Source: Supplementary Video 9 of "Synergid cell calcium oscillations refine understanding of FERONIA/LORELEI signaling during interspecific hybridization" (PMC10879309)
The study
The authors pollinate Arabidopsis thaliana pistils with pollen of the same species, of related species or of a mutant, open the pistil, and film synergid cells (two cells flanking the egg in the ovule) as a pollen tube arrives, recording calcium by confocal microscopy.

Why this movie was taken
The female is an A. thaliana fer (feronia) mutant, lacking a synergid-expressed receptor-like kinase; the pollen is wild-type Olimarabidopsis pumila, a more distant relative. It is one of a set comparing wild-type, lre and fer females. Synergids express the FRET calcium sensor MYB98:YC3.60 (calcium read as the YFP/CFP ratio); O. pumila pollen tubes carry red LAT52:dsRED. One panel, apparently rotated, with the cross printed at the bottom. The paper does not give the movie's colour key or say what the oval patch is. Processing included ratio calculation within hand-drawn synergid regions, subtraction of pollen fluorescence, despeckling and, where needed, drift correction. Images were taken every 10 s, from before contact to 1 h after; no clock or scale bar is visible in the frames supplied.

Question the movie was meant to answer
Does the synergid calcium signal change over time with an O. pumila pollen tube when the female lacks FER, and what happens to the tube and synergids?

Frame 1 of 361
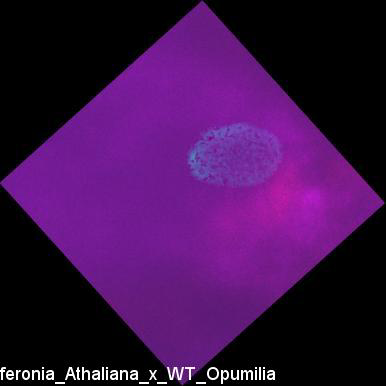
The two synergids sit beside the egg at the micropylar end of the ovule, where they guide the pollen tube in and then control its reception. In wild-type A. thaliana, they secrete peptide attractants and sense the arriving tube at the filiform apparatus, their infolded, micropyle-facing wall. There the receptor-like kinase FER acts with its partner LRE. Tube arrival sets off synergid calcium oscillations, and the tube then slows, bursts and releases its sperm as the receptive synergid degenerates. In earlier work on same-species crosses, fer synergids failed to produce the normal calcium signature and tubes overgrew without bursting. This cross asks whether a foreign O. pumila tube can still evoke a calcium response without FER, and how the tube and synergids fare.

The synergids appear to be in their starting state. The oval patch is probably the outlined synergid region, carrying the YC3.60 signal; it is mottled and stronger at one end, but a single frame cannot separate a local calcium difference from uneven sensor or ratio noise. Diffuse signal beside the opposite end may be LAT52:dsRED from a tube out of focus, or tissue background. No tube outline or tip is resolved, so contact cannot be judged, and this frame serves as the baseline.

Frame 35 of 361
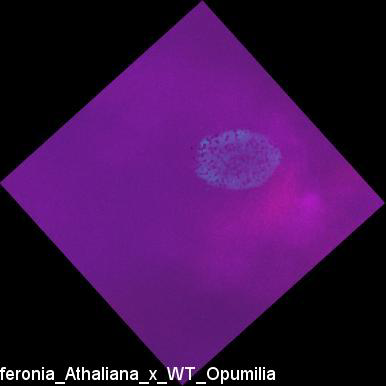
The synergids hold a low YC3.60 ratio in their interior through these first six minutes or so, while brief high-ratio spots flicker repeatedly around their margin. For the first four minutes most spots sit at the end away from the diffuse signal, where the ratio was already higher at the start. Two larger flares then follow. Near 4 minutes both ends light up together for about 20 seconds. Near 5 minutes the far end flares again with a crescent along the flank facing the diffuse signal, and the interior lifts slightly for another 20 seconds.

Short local calcium entry at the synergid surface could do this. However, the flares hug the edge of the measured region, where weak sensor signal makes a ratio unstable, and they arise at opposite ends at once, which a single tube contact would not explain. No wave crosses the cell body.

The diffuse signal stays against the opposite end, with no advancing tip or discharge. If it is the O. pumila tube, it has not visibly grown or burst; contact remains unconfirmed, so nothing here can yet be attributed to loss of FER.

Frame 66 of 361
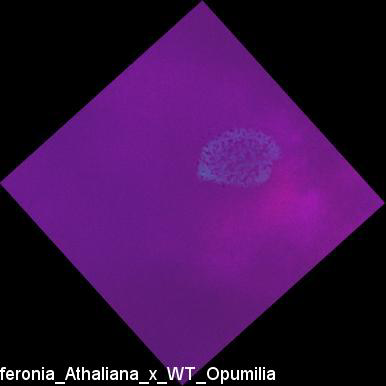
The synergids' interior stays at low calcium through about 11 minutes, and their marginal flares become sparser. The YC3.60 ratio in the middle stays nearly flat, and no sustained rise or cell-wide oscillation develops.

Two flares stand out. At 7.7 minutes a small spot saturates on the rim toward the end away from the diffuse signal. At 10 minutes the rim of the opposite end, the one nearer that signal, flares instead, and is back near baseline 10 seconds later. Real, local calcium transients at the synergid surface could be that brief. However, the highest values are specks at the region's edge and the interior barely follows, so unstable ratios there or imperfect pollen subtraction are at least as likely. The measured region has also shrunk since the start, probably because dim parts of the sensor signal are dropping out.

The diffuse signal keeps its place, with no resolved tip, advance or discharge. A tube waiting nearby, or lying out of focus, remains possible, so the role of FER is still untested here.

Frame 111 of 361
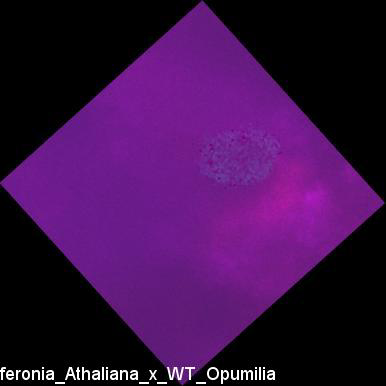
The synergids settle to a slightly lower ratio from about 11 minutes, then produce two flares before going quiet again by about 17 minutes. At 15 minutes the YC3.60 ratio rises for 10 seconds on the flank facing the diffuse signal. Near 15.8 minutes a compact patch saturates at the nearer end; within 10 seconds it extends along one whole long side, while the interior roughly doubles its modest level. It then shrinks to two remnants and is gone by 16.5 minutes.

This order, from one pole along the cell in about 10 seconds, is what a travelling calcium signal would look like. In wild-type same-species crosses, oscillations begin at the micropylar pole and spread toward the other [PMC6358865]. The neighbouring tissue hardly moves during the flare, so displacement is a weak explanation. A small fluctuation in tissue brightness leaves focus as a rival, and the high ratio still follows the edge. Two flares do not establish an oscillation.

A compact spot beside the diffuse signal is probably ovule tissue rather than tube, because its brightness is not specific to dsRED. No tip advances and no contents spread; neither tube burst nor synergid breakdown is evident.

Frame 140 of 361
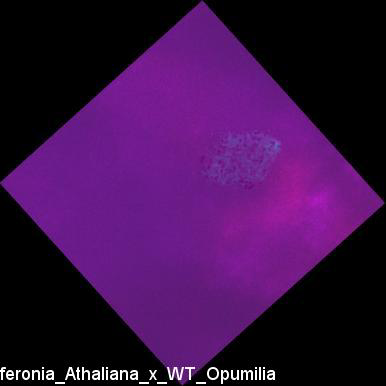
The synergids become clearly more active between about 18 and 23 minutes, firing a run of brief local flares. At 18.8 minutes the YC3.60 ratio saturates in a cap over the end nearer the diffuse signal and extends along one side 10 seconds later. It is gone after another 10 seconds. Smaller flares follow at that end at 20.2, 21, 22 and 22.8 minutes, with spots on the flank facing the diffuse signal near 21.8 and 22.5 minutes. The interior follows only weakly.

The recurring location fits repeated calcium entry or release near a tube contact site, which would suggest some signalling without FER. The largest cap appears with the neighbouring tissue almost still, so movement does not readily explain it. The gaps, from under one to nearly three minutes, are too uneven to call a regular oscillation, and all the flares touch the edge, where the ratio is least reliable. The measured region shrinks and turns ragged in the last minute, which by itself does not show synergid breakdown.

The presumed tube signal shows no clear advance or discharge.

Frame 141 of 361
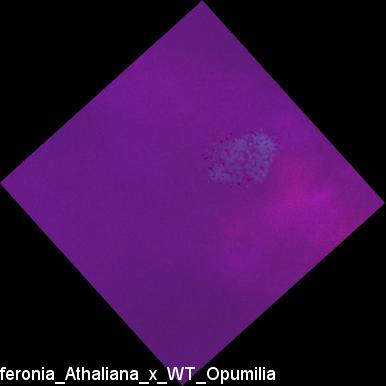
The synergids show no convincing new calcium response in this 10-second step, at about 23 minutes. The small raised YC3.60 spot at the end that flared before has softened into a slightly broader, weak elevation, and the middle of the patch stays near its earlier ratio. This could be calcium dispersing from a local source, but the change is no larger than the frame-to-frame flicker.

The measured region also becomes more compact and loses part of its ragged margin, while the surrounding ovule tissue shifts slightly and dims in the same step. Living synergids would be unlikely to remodel this much in 10 seconds, so a small change in focus and position probably explains both. That further weakens any reading of the ragged outline as synergid breakdown. It does not show tube discharge either, because no signal spreads into the synergid region and no tip is seen to advance.

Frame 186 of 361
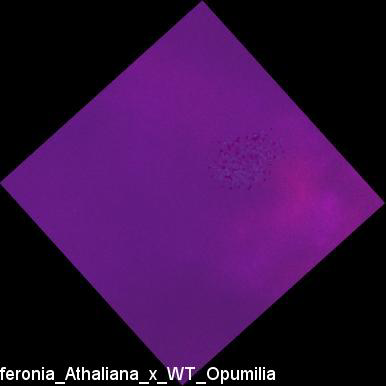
The synergids' sensor signal weakens between about 23 and 31 minutes, adding to a slow decline already under way. The measurable region shrinks by roughly a third, mostly by 27 minutes, the YC3.60 ratio sags, and gaps open inside it. Small rises still appear: spots at the end nearer the presumed tube near 24 and 25 minutes, then a weak elevation at 26.8 minutes through the half of the region on the tube's side. That last one is gone 10 seconds later, and no comparable rise follows.

Falling cytosolic calcium could lower the ratio, but the growing gaps suggest that the sensor signal itself is becoming too weak to measure. The surrounding ovule tissue has also been dimmer since the focus change at 23 minutes, so focus and bleaching are the likeliest causes, and loss of synergid cytoplasm is not needed. Degeneration cannot be claimed: no cell-wide calcium surge precedes the fade.

The presumed O. pumila tube signal persists. It and the adjoining tissue move together slightly away from the synergid end, which looks like drift rather than tube growth, and nothing spreads into the synergids.

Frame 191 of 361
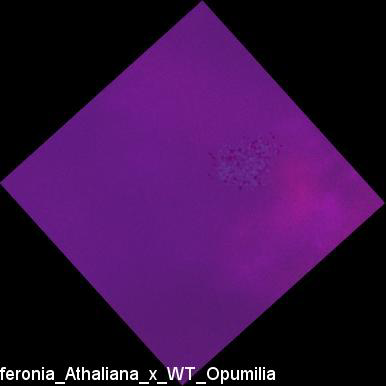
The synergids mount no calcium response over these 50 seconds, to about 32 minutes; the YC3.60 ratio stays at the low level it had fallen to, with no flare at the end that responded earlier. Gaps in the signal keep changing position across the region from one image to the next, and its outline loosens and tightens without a trend. This reshuffling is too fast for cell remodelling and fits a sensor signal near the limit of measurement, so a small calcium change could now be missed.

The fade is therefore not accelerating, as it might if a synergid were rupturing and losing its cytoplasm, although slower degeneration remains possible. The presumed O. pumila tube signal holds its place, and the surrounding tissue stays as dim as before. No tip advances and nothing spreads into the synergids, so neither growth nor burst is shown.

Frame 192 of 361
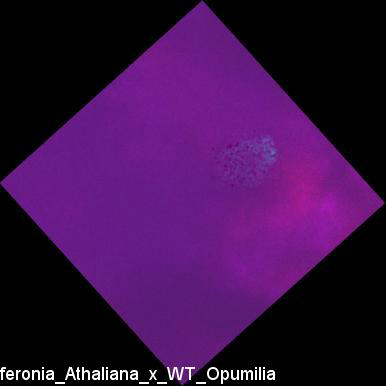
The synergids regain a measurable YC3.60 ratio within this 10-second step, at about 32 minutes, most strongly at the end nearest the presumed tube, which had flared before and then lost the most signal. Empty pixels there give way to a continuous, modestly raised cap, while the rest of the region stays low. Calcium entry or release can act this fast, so a new local transient near a possible tube contact is plausible. However, the neighbouring diffuse signal sharpens at the same moment, so tissue returning toward focus could produce much of the rise, and a single frame cannot settle it.

The recovery does argue that the earlier fade was not simply irreversible bleaching or loss of synergid cytoplasm, at least at this end, making focal drift or low calcium likelier. The presumed O. pumila tube signal brightens in place without an advancing tip or spread into the synergids, so neither growth nor burst is shown.

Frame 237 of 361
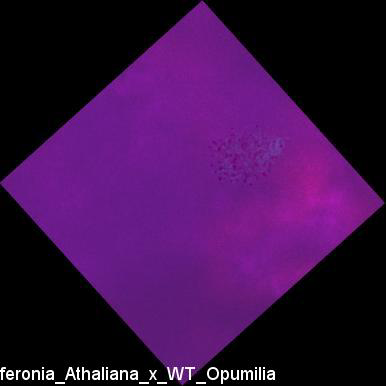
The synergids lose the 32-minute rise within about 20 seconds, then show several more weak, local rises at the same end. The YC3.60 cap near the presumed tube is gone by 32.2 minutes although the surrounding tissue stays as bright as when the cap appeared, so focus alone does not explain its disappearance. The ratio then stays low, with scattered gaps, until about 36 minutes. That end rises again at 36 and 37 minutes, more faintly near 38, and a small spot remains at the tip of the region by 39 minutes.

Repeated rises at one pole fit local calcium entry or release, perhaps where a tube touches the filiform apparatus, and would imply some signalling without FER. The irregular intervals and silent interior do not make a cell-wide oscillation, and thicker or better-focused cytoplasm at that end could also make its ratio easier to measure.

The presumed O. pumila tube signal persists, with only a slight shift that probably reflects tissue drift. Neither growth, burst nor synergid collapse is evident.

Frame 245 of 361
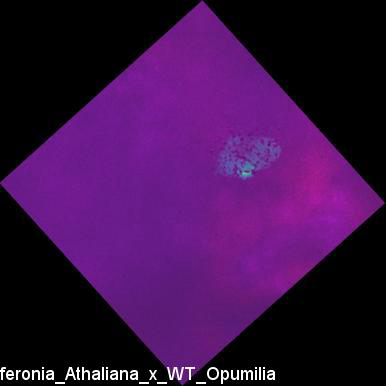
The synergids now produce two calcium excursions in under a minute, the second reaching their interior. At 39.8 minutes the YC3.60 ratio saturates in a compact spot at the end that has flared repeatedly; 10 seconds later only a modest cap is left, and it fades over the next 20 seconds. From 40.5 minutes a weaker elevation spreads through most of the region, and by 40.7 minutes a new hotspot sits midway along the flank on the tube signal's side, well away from the first.

Local calcium entry followed by spread into the cell body could give such a sequence without FER. However, the first flare had almost gone before the interior rose, so the second hotspot may be a separate source, or may lie in the other synergid, since the two cells are not resolved. The tissue does not move as it appears, so displacement is not the cause, but both hotspots touch the edge, where the ratio is least reliable.

The presumed O. pumila tube signal neither advances nor spreads, so this excursion is not visibly linked to tube burst.

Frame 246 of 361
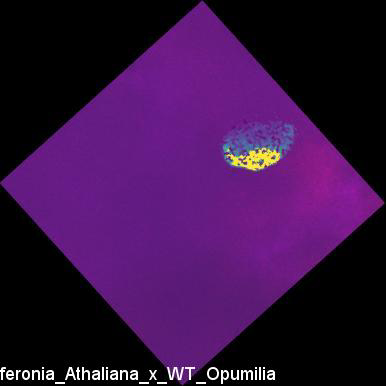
The synergids show their strongest YC3.60 rise of these recent minutes, at about 40.8 minutes, just as the whole tissue lurches. Within 10 seconds the small hotspot on the flank becomes a saturated band along that flank, reaching from the end away from the presumed tube to beyond mid-length, while the rest of the region rises less. A sudden calcium influx or release from stores could load one side of the cell this fast, and the hotspot was already there while the tissue was still, which fits a real local start.

However, the synergids, the presumed tube and the neighbouring tissue all jump together in this step, and the band lies along the synergids' trailing edge with a width similar to the jump. If the two sensor channels were recorded slightly apart, displacement could have inflated the ratio there.

The presumed O. pumila tube signal dims and blurs as it moves. A bursting tube might jolt the tissue, but so might the preparation settling, and no discharge is visible. Persistence of the band once the tissue settles would favour real calcium.

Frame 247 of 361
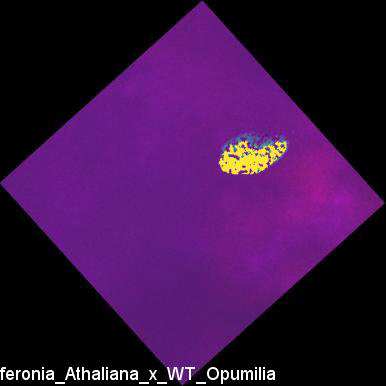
The synergids' high YC3.60 ratio now spreads from one flank through most of the measured region in 10 seconds, to about 41 minutes, leaving only a thin low fringe along the opposite edge. Taken at face value, calcium has swept across the cell body from that flank, as release from internal stores or entry through a failing membrane could do, and the response is far larger than any earlier flare.

Movement explains this less well than the previous step. The tissue has jumped most of the way back, which should shift a displacement artefact to the opposite edge, yet the high ratio has widened from the same side. Loss of CFP signal, or a change in focus left by the jolt, could still widen it, and the ratio steps almost directly from low to the display maximum, so its true level is unknown.

The presumed O. pumila tube signal is back near its earlier place, slightly dimmer than before the jolt. No discharge reaches the synergids, so tube burst is not shown, and the shallower outline alone does not establish synergid collapse.

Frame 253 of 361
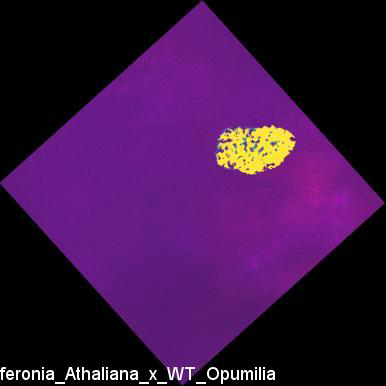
The synergids now hold a cell-wide, very high YC3.60 ratio rather than recovering, as they did after every earlier flare. The low fringe along one edge is overtaken within about 20 seconds, and the whole region then stays near the display maximum to 42 minutes, apart from scattered gaps and small lower patches near its middle. The tissue has been nearly still throughout, so displacement between sensor channels cannot sustain it.

A flood of calcium, by sustained entry or emptying of stores, is the likelier reading and would mean that a large rise can occur without FER. In wild-type synergids the calcium peak accompanies tube burst [PMC6358865]. In the wild-type same-species movie of this set, a similar saturation lasts only about 20 seconds and comes with dsRED pouring along the synergids and abrupt thinning of the synergid region. Neither is seen here, so this may be an uncoupled or different response. Loss of CFP signal, or released dsRED leaking into the YFP channel, could also raise the ratio, and saturation would hide any oscillation.

The presumed O. pumila tube signal keeps its place without visible discharge, so neither burst nor cell death is established.

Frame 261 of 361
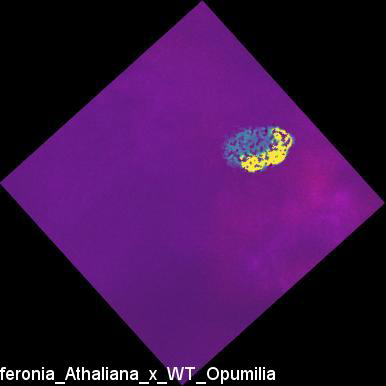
The synergids come out of the cell-wide high-calcium state after about two and a half minutes. The YC3.60 ratio stays near the display maximum until about 42.8 minutes, then falls within 30 seconds, first at the end farthest from the presumed tube and the flank away from it. That leaves a saturated crescent along the end and flank nearer the tube. Pumps returning calcium to stores or out of the cell could clear it this way, with influx persisting nearest a tube. Alternatively, one synergid may have recovered before the other, since the two are not resolved.

The tissue is almost still during the retreat, so channels sliding out of register do not explain it. Clearing does not by itself show that the cells survived: in the wild-type same-species movie of this set, the burst-linked surge also shrinks to a strip along one flank and disappears. That surge is several times shorter than this one, so a prolonged calcium load remains the distinctive feature here.

The presumed O. pumila tube signal stays in place, with no visible advance or discharge.

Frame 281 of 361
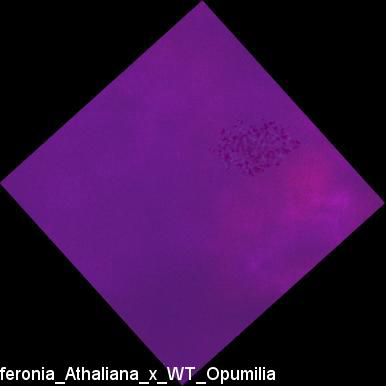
The synergids lose the high-calcium signal completely and then fall below their earlier resting level. The saturated YC3.60 crescent breaks up and shrinks within 30 seconds to a small spot on the flank on the presumed tube's side, and is gone by 44 minutes. The ratio drops below its pre-surge level by about 45 minutes and then sinks more slowly, until at 46.7 minutes it barely stands out from the tissue.

Pumps could clear calcium this quickly, but the continued drop below baseline, with growing gaps and a looser outline, suggests that the sensor itself is failing. A surge followed by sensor loss fits synergid breakdown, through leaking cytoplasm or, as a guess, vacuole rupture whose acid dims YFP. In the wild-type same-species movie of this set, the sensor also fades after burst, but there the region thins abruptly, which it does not do here. Focal drift or bleaching remains possible, because the fade continues a decline that began well before the surge.

The presumed O. pumila tube signal strengthens slightly, and a faint haze grows along the neighbouring synergid flank. That could be slow dsRED leakage or a small change in focal plane; without a resolved tip or abrupt discharge, burst is unproven.

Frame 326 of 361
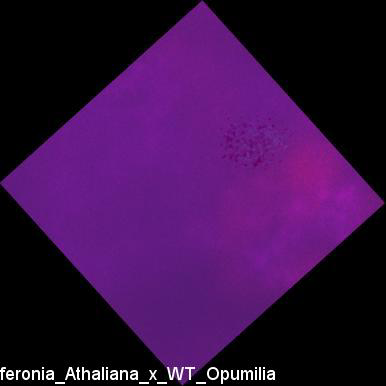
The synergids stay in the low, failing-signal state from 46.7 to about 54 minutes, apart from two faint, brief rises. The YC3.60 ratio barely stands out from the tissue, but the end nearer the presumed tube lifts at 49 minutes and again near 50.6 minutes, the second lasting about 20 seconds. Both are weak but coherent and exceed the surrounding flicker, and they lie where most flares since 10 minutes have arisen.

These rises suggest that some sensor, and perhaps a living synergid, remains at that end. One synergid might have broken down while its partner kept its cytoplasm, but the two are not resolved. Better-focused cytoplasm at that end could also make its ratio easier to measure. Bleaching or slow focal drift would explain the lasting low signal as well as breakdown does, and the region still loosens and tightens without a steady collapse. With so little sensor signal, silence elsewhere cannot be read as resting calcium.

The presumed O. pumila tube signal persists beside the synergids, weakening slowly. No tip advances and nothing spreads abruptly into the synergid region, so this interval shows neither the overgrowth known from same-species fer crosses nor a burst.

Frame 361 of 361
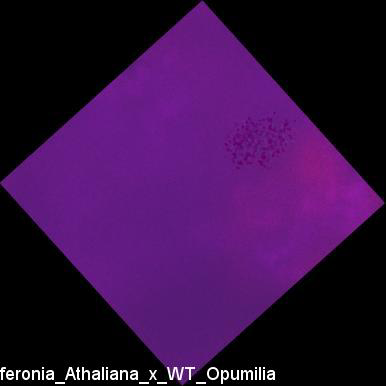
The synergids end the hour without recovering a clear calcium response. From 54 to 60 minutes the YC3.60 ratio stays at or below the surrounding tissue level and gaps riddle the region, more so toward the end, so a small calcium change would be missed. The low state has now lasted over 13 minutes, which fits a synergid that broke down after the 41–44 minute surge. However, the region keeps its place and approximate extent, and both the surrounding tissue and the presumed tube dim and soften in these last minutes, so bleaching or focal drift remains a live alternative. In earlier work fer and lre synergids did not collapse after tube reception [PMC8976062], so breakdown here would need direct evidence.

The presumed O. pumila tube persists beside the synergids, with no resolved tip, advance or discharge.

Across the hour, the synergid signal did change: brief flares first mostly at the far end, then mostly at the end nearer the tube, and finally one cell-wide excursion lasting about two and a half minutes. If these were real calcium, fer synergids can still respond in this cross, but without a regular oscillation. Tissue movement affects the excursion's start but not its persistence, and neither tube burst, overgrowth nor synergid death is established.

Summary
Synergids attract the pollen tube, sense it at the filiform apparatus and control its burst. FER, with LRE, is needed for synergid calcium oscillations when the tube arrives [PMC8976062]. Here the fer synergids kept a low YC3.60 ratio in their interior for 40 minutes, while brief flares recurred at their margin. For the first 8 minutes most flares were at the end away from the presumed O. pumila tube, the largest, near 4 and 5 minutes, also touching the tube's side. From 10 minutes nearly all were at the nearer end or its flank, with saturated caps near 16 and 19 minutes and smaller flares to 23 minutes. Only weak rises followed, to 38 minutes, as the sensor signal slowly faded.

After another flare at 39.8 minutes, a hotspot at 40.7 minutes on one flank grew, as the tissue lurched, into a saturated signal across the whole region. It held until 42.8 minutes, retreated toward the tube's side and was gone by 44 minutes. The ratio then sank below its starting level, with two faint rises near 49 and 50.6 minutes. Synergid breakdown could explain this, but so could bleaching or focal drift. The tube-like signal persisted without a resolved tip, growth or abrupt discharge.

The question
The movie answers this partly. The synergid signal does change without FER: marginal flares (frames 1–35, 61, 91–99, 114–138, 192, 217–240) lead to one cell-wide excursion (frames 245–264) and lasting low signal (frames 270–361). No regular oscillation appears. Movement cannot sustain the excursion, because the tissue was still from frame 248. Its size is unknown, because the ratio saturated and separate CFP and YFP signals are not shown.

Other movies of the set limit the reading. Brief marginal caps also occur in wild-type and lre females with O. pumila pollen, so they are not special to fer. In the wild-type same-species movie, saturation lasts about 20 seconds, dsRED pours along the synergids and the synergid region thins at once. Here saturation lasted several times longer, with only a faint, slow haze beside the synergids and no abrupt thinning. Contact, burst, overgrowth and degeneration remain undecided, and one ovule cannot show what FER contributes.

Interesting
First, flares move from the far end to the end nearer the tube at about 10 minutes, and the 16-minute flare spreads from there along one side in 10 seconds. This could mark tube contact and FER-independent calcium entry. Confidence is low to moderate, since all flares touch the edge. Three-dimensional imaging with a wall stain and a calcium-insensitive YC3.60 control would test it.

Second, the large excursion resembles the burst-linked surge of the wild-type movie but lasts much longer, with no visible flood of tube contents. This could be calcium overload uncoupled from normal burst, or a slow leak from the tube. Confidence is low. Raw CFP and YFP traces, a single-wavelength calcium sensor, and tube and synergid membrane markers would separate these.

Third, the measurable region shrinks by about half by 27 minutes, then regains much of its extent during the excursion. That argues that the early shrinkage was mostly fading sensor signal rather than lost cytoplasm, though focus could contribute. Confidence is low to moderate. A plasma-membrane marker in z-stacks, with unpollinated fer ovules imaged identically, would test it.

